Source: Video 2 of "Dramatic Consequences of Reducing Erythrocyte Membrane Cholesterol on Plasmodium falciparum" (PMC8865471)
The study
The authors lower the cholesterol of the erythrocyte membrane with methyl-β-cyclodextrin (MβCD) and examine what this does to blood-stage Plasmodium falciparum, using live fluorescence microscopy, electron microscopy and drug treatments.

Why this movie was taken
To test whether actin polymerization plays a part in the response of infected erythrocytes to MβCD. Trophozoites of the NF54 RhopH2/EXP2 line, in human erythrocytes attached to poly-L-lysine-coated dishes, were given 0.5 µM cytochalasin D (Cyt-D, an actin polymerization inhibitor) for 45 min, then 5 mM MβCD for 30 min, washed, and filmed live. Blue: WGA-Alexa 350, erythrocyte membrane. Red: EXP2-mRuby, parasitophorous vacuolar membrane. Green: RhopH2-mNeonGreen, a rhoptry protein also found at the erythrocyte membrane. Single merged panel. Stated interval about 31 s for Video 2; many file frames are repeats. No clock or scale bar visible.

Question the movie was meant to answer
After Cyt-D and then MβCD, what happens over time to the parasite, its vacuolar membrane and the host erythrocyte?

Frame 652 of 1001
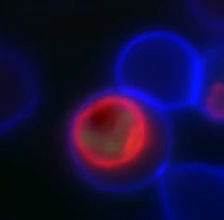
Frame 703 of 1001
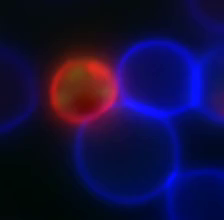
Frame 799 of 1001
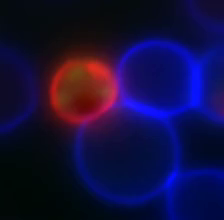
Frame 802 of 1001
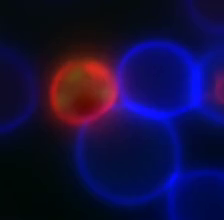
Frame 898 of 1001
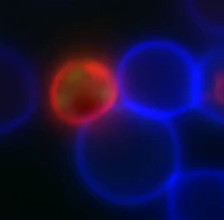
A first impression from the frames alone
The same parasite pole faces host membrane before and after exit: a possible hinged, turned-over exit. Seen: before exit the hemozoin region lies close to the host rim on the exit side. After exit it lies against the outside of the former host. Going clockwise, the order of landmarks changes from hemozoin, EXP2 fold, RhopH2 patch to hemozoin, RhopH2 patch, fold. This reversed handedness cannot come from rotation in the image plane if the landmarks are the same structures. Inference: the parasite turned over in depth, perhaps while this pole stayed linked to the host membrane and the edge of the opening curled outward, which would also explain the lasting docking. Free tumbling followed by adhesion is the alternative.

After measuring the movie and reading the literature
One expelled malaria parasite turned round, possibly over
In the one expulsion that could be followed, a malaria parasite turned about 150-180 degrees while leaving its red blood cell, so the end nearest the exit side faced back towards the emptied cell afterwards; a flip in depth is somewhat more likely than a spin in the image plane, and nothing shows a hinge.

What cannot be tested comes first. The exit was never imaged, there is no depth information, and only one expulsion could be scored. The claims below concern that one parasite.

It sits off-centre in a round host, pressed against the upper-left membrane, with a dark region, probably the pigment-filled food vacuole, on that side. Between frames 699 and 701, adjacent real time points stated to be 31 s apart, it appears outside, beyond that same side.

The first reader's main point holds in 1 of 1 event. The dark pole is at 123-130 degrees up to exit and at 276-278 degrees afterwards. Before exit it lies 18 degrees from the touching host membrane and almost exactly on the later exit direction; afterwards it lies 28-30 degrees from the direction of the former host. A parasite pushed straight out would keep its leading pole in front. This one has it behind. A turn of roughly 150-180 degrees is well supported.

Whether it turned over in depth is less sure. With the red vacuolar fold included, a mirrored pattern fits far better than a rotated one (0.81 against 0.35). But green alone hardly separates them (0.86 against 0.84), and the edge shrinks when earlier pre-exit frames are used. Inner red from earlier frames even prefers a rotation, though at an angle that disagrees with green, and it fails one control. The fold had also slid about 25 degrees over the body before exit, in the direction an in-plane spin would need. I put a turn with a real depth component at 0.55 to 0.6, and a spin with a slipping fold at 0.3.

The hinge was looked for and not found. No separate red remnant appears in this host, although the same filter finds those in Video 1, and no blue curl is seen. A dimmer stretch of host rim could be an opening or shading. The parasite also touches a neighbouring erythrocyte, so lodging between two attached cells explains the docking. A random pole would face the host this closely about one time in six. Pigment in the paper's Fig. S2 faces various ways.

Neither other movie could be scored: Video 1 has an expulsion with tethers but no pole I could follow by eye; Video 3 has none.

The paper, the nearest work I opened, reports fast expulsion, tethering and failure of Cyt-D to prevent it, but nothing on orientation in what I read. What is left as new is one turned parasite. Fast volumetric imaging of many expulsions would settle it.

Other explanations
1. In-plane spin of about 155 deg plus slippage or re-formation of the vacuolar membrane fold (0.3). For: green alone nearly allows it; the fold had already slipped 25 deg in the needed direction; the paper says Cyt-D alters the PVM. Against: about 87 deg more slip needed in one step; band-passed green leans to the mirror.
2. Free tumbling, then chance docking: a form of the favoured turn, not excluded, preferred to a hinge. The parasite also touches a neighbouring erythrocyte (centre distance 74.1, radii sum 73.3), so it may be lodged between two attached cells. A random 2D pole falls within 28 deg of the host about 16% of the time.
3. Hinged exit with curled host membrane (0.1). For: PVM tethers are reported and seen in Video 1. Against: no separate red remnant in this host (local excess 4-5, parasite rim 55; two Video 1 remnants 69 and 81); no clear blue curl. The host rim is dimmer at 120-135 deg after exit (74-94, about 110 elsewhere on the free rim): an opening, shading by the dark pole, or overlap.
4. Internal rearrangement without rotation (about 0.05): dark pole and foci keep similar radii and relative brightness.
5. Splice or image flip: excluded, since neighbouring cells keep position and handedness.

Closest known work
Nearest, opened: PMC8865471 itself. Same: fast expulsion, host left unlysed, PVM tethers to host. New here: only the turn of a tracked pole, in 1 parasite.
PMC5824807 (opened, passages): P. berghei gametocyte egress; cites curling at the pore of P. falciparum gametocytes and host membrane staying attached in one piece, but itself finds vesiculation. Different stage and natural egress; no tracked pole in the passages read.
PMC7566142 (opened, passage): hypothesis of merozoite exit through one opening with membrane contortions at its edge.
PMC4058088 (opened, passages): MβCD at 1.2 mM on infected cells, no lysis seen; no expulsion in passages read.
PMC7393353 (abstract opening only, not opened): PVM-parasite contact domains, relevant to fold slippage.
Membrane curling in merozoite release is known to me from memory only; a check did not return it.

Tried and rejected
Green-only registration as proof of a flip: rejected, near tie, and mirrored controls of unmoved frames still score 0.90. Inner red registration: rejected as a judge, because it fails a control and its angle disagrees with green. Search for a retained red tether or blue curl: not found, while the same red filter finds Video 1 remnants. Turn in Video 1: by eye only, ambiguous; registration not run. Patch tracking for stage drift: shifts disagree between cells (0 to 7 px); not used. Counting 300 file frames after exit as evidence: rejected, about four time points.

